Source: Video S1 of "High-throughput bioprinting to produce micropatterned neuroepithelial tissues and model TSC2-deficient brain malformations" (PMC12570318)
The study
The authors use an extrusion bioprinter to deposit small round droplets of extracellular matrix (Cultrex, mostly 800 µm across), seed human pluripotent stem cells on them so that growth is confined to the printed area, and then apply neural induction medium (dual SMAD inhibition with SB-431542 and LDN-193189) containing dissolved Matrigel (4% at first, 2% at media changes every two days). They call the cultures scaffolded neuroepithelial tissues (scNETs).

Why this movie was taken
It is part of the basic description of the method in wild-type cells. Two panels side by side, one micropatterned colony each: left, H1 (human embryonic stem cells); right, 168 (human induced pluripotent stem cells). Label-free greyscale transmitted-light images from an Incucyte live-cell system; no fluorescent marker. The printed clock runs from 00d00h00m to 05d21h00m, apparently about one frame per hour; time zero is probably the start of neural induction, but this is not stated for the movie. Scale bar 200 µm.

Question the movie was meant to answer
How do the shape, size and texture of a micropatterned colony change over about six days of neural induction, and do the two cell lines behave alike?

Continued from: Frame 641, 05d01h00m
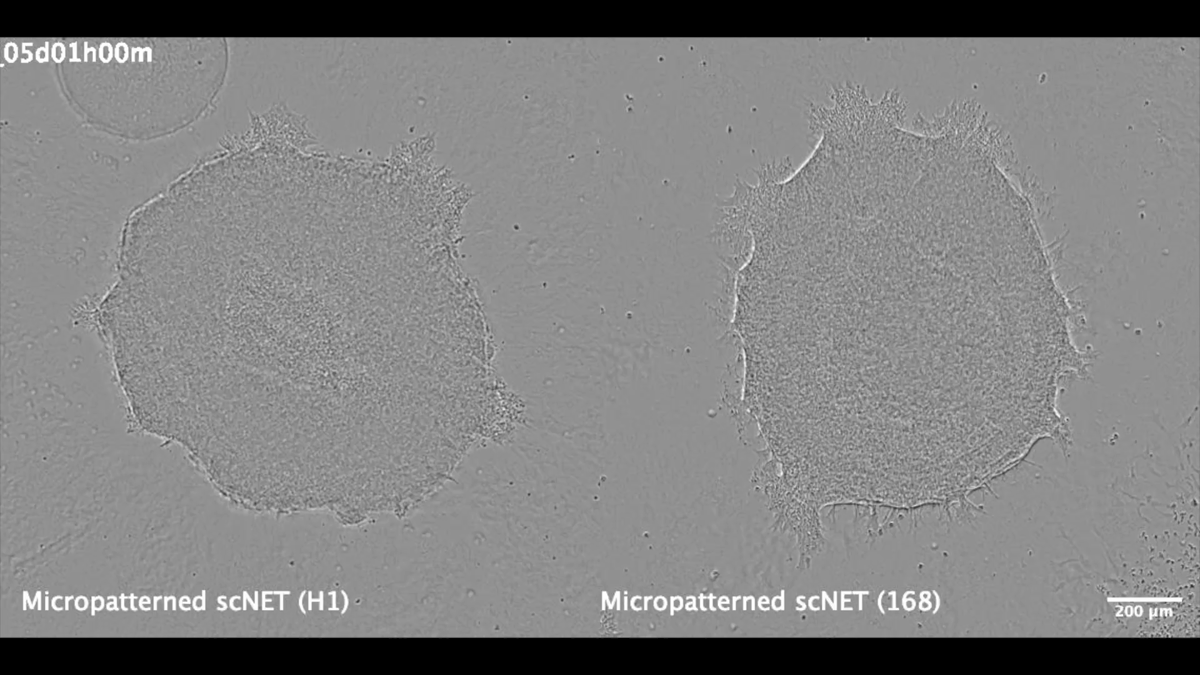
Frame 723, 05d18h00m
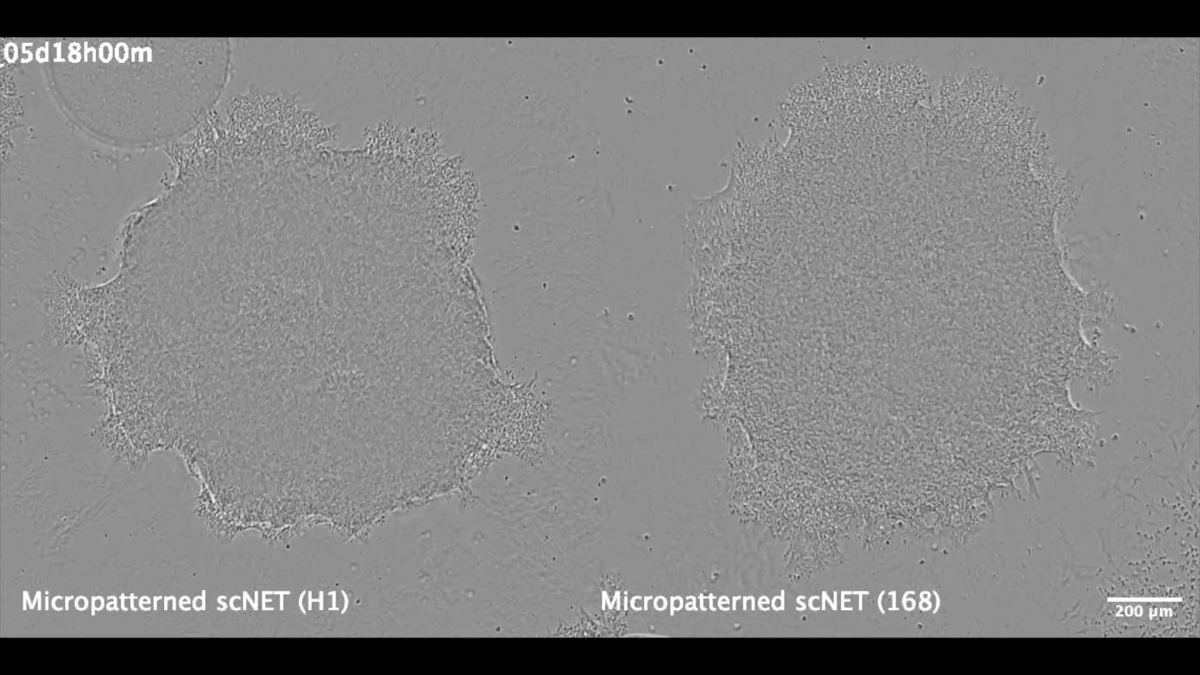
Cells at both margins keep migrating out collectively, and in 168 this outgrowth has become nearly continuous around the colony. Its fans advance steadily by roughly 50–90 µm in 17 h (about 3–5 µm per hour) and merge sideways. The smooth concave segments between them shorten and shift outward, and most of those on the lower edge and the flank opposite the spiky side are overtaken from about 10–13 h. These segments are probably actin cables bridging stretches with poor adhesion; crawling neighbours narrow each gap from its ends. The cells may be moving on matrix they secrete, or on Matrigel settled from the medium, so the printed boundary no longer confines them.

H1 follows the same course later. Its separate fans broaden by about 45–80 µm, and new concave arcs form between them, which resembles 168 a day earlier. Its coarse centre outlasts that of 168: it stays distinct, though faint, until about 12 h and then weakens without quite disappearing, and no inner rim returns. A gradual fade favours slow thickening or merging of the layers over a late sweep of closure, although fusion remains unproven. Neither sheet retracts as its fans advance, so tissue is being added outward.

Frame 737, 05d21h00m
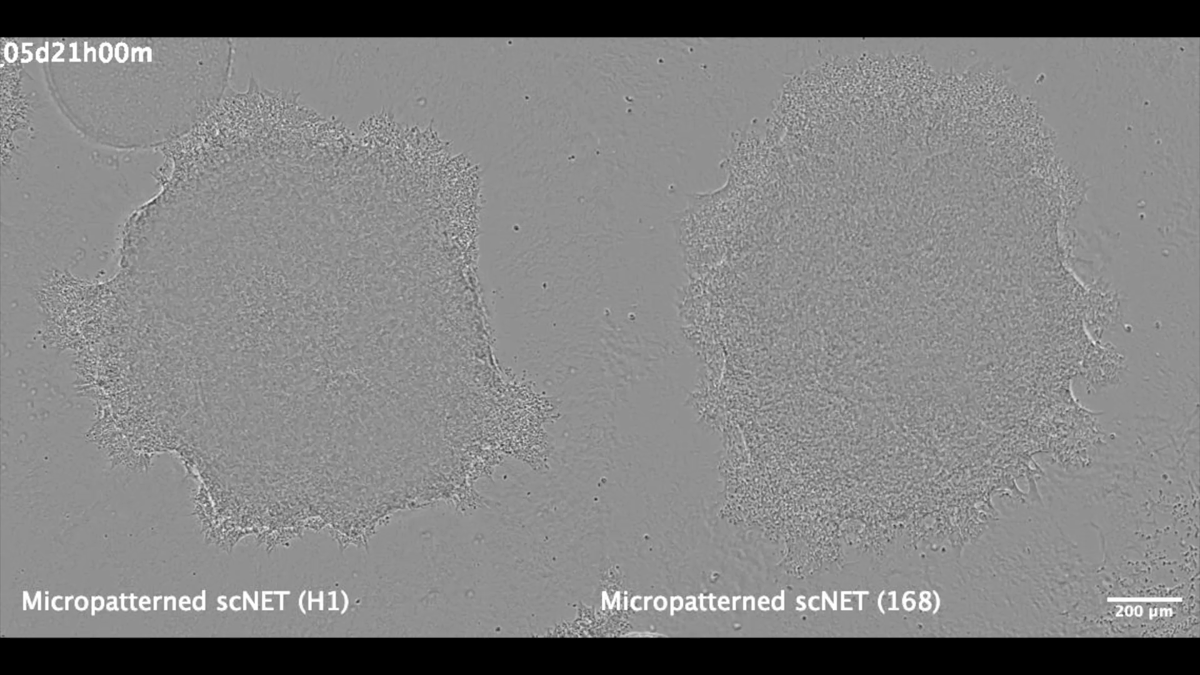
Cells at both margins keep migrating out collectively, by roughly 15–25 µm in three hours where the fans are widest, at a rate similar to or slightly above the earlier 3–5 µm per hour. In H1, the two upper fans merge as cells fill the concave gap between them, the step 168 took earlier; its side and lower fans also advance. In 168, the notch in the upper outgrowth fills in, while concave arcs on the spiky flank persist, probably still held by actin cables. A narrow gap inside the opposite flank shrinks to a line, suggesting that cells are closing over it.

Each colony has a coarse outer band of fans around a finer-grained interior, most clearly in 168; a slightly coarser centre still lingers in H1. The band probably consists of flatter, spreading cells around thicker epithelium, though focus contributes. Overall, the lines differ in timing and in how visible their folding is but end alike: broad, outgrowing sheets without a visible inner rim. The study's 3D recording of another day-6 H1 tissue shows a ZO-1 plane buried between two cell layers, with PAX6 in nuclei, which fits a fold with apical surfaces facing inside and a neural fate; this unlabelled movie cannot show either.

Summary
Pluripotent cells form a cohesive sheet held to a printed matrix disc. From about 2–5 h, a sharp front travels inward, at roughly 15 µm per hour in H1 and 10 in 168, while the outer boundary also draws in and each colony loses about 15% of its area by 17 h. The sheet's edge is probably folding over itself, helped by contraction and overlying matrix. H1 keeps a coherent rim that slows after 19 h, closes unevenly and stops near 330–350 µm across at about 01d19h. In 168 the front breaks into arcs by 19 h but creeps on, and its rim is hard to trace after about 01d04h; a coarse centre about as wide as the last traceable opening persists until day 4. After 17 h, 168 slowly expands, and H1 does so from day 3, while tension draws smooth edges between advancing corners. From about 04d02h, 168 extends fine processes. Both colonies then send collective fans beyond their former edges, most clearly from 05d01h to 05d21h. H1's rim is barely traceable after an unrecorded gap on day 4 and does not return, though its coarse centre fades only on day 5.

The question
The movie answers this partly. Both colonies first shrink, regain their starting area by about 03d14h, then reach roughly 1.2–1.4 mm across including their fans by 05d21h. Their shapes go from smooth disc (00d00h) to spiky (01d01h), smooth-edged with corners (03d14h) and lobed (05d21h). Both form a folded ring around a coarse centre. They differ in visibility and timing: H1's rim stays sharp and closes further (01d01h, 01d14h), while 168 loses its coarse centre and forms continuous outgrowth sooner. They end alike, with coarse borders around finer interiors. Hour-to-hour texture is the weakest measure because focus alters it. One colony per line cannot separate line differences from chance, and the images show neither height, lumens nor neural identity.

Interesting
1. The inward front starts within hours, probably before neural fate, so it may be a mechanical response to overlying matrix. MDCK sheets under collagen fold in from their edges in the same way (PMC4149355), and the study's stained day-6 H1 tissue has a ZO-1 plane buried between two cell layers, so I am fairly confident that it is folding. Confocal stacks with ZO-1 during the first day, with and without Matrigel or SMAD inhibitors, would test the cause.

2. Closure stops with an opening left, whereas 250 µm micropatterned colonies fold into closed cysts in concentrated Matrigel (PMC13341112). Size, softer overlay or tethering could explain this. H1's sharper rim could reflect contractility or starting geometry, as 168 already had a crease at 00d00h. I have low confidence that it is line-specific; an inner ring is also visible in the study's TSC2−/− 168 colony at 01d02h. Matched colonies of several diameters, with brief blebbistatin or laser cuts of the rim, would help.

3. Cells escape confinement on day 4, beginning at corners, while concave arcs persist between fans. They may have gained new adhesive matrix or changed identity; neural crest-like migration is a guess. I am confident of the outgrowth, not its cause. Staining for laminin, PAX6, SOX10 and phospho-myosin, with proliferation blocked or Matrigel withdrawn, would separate these.

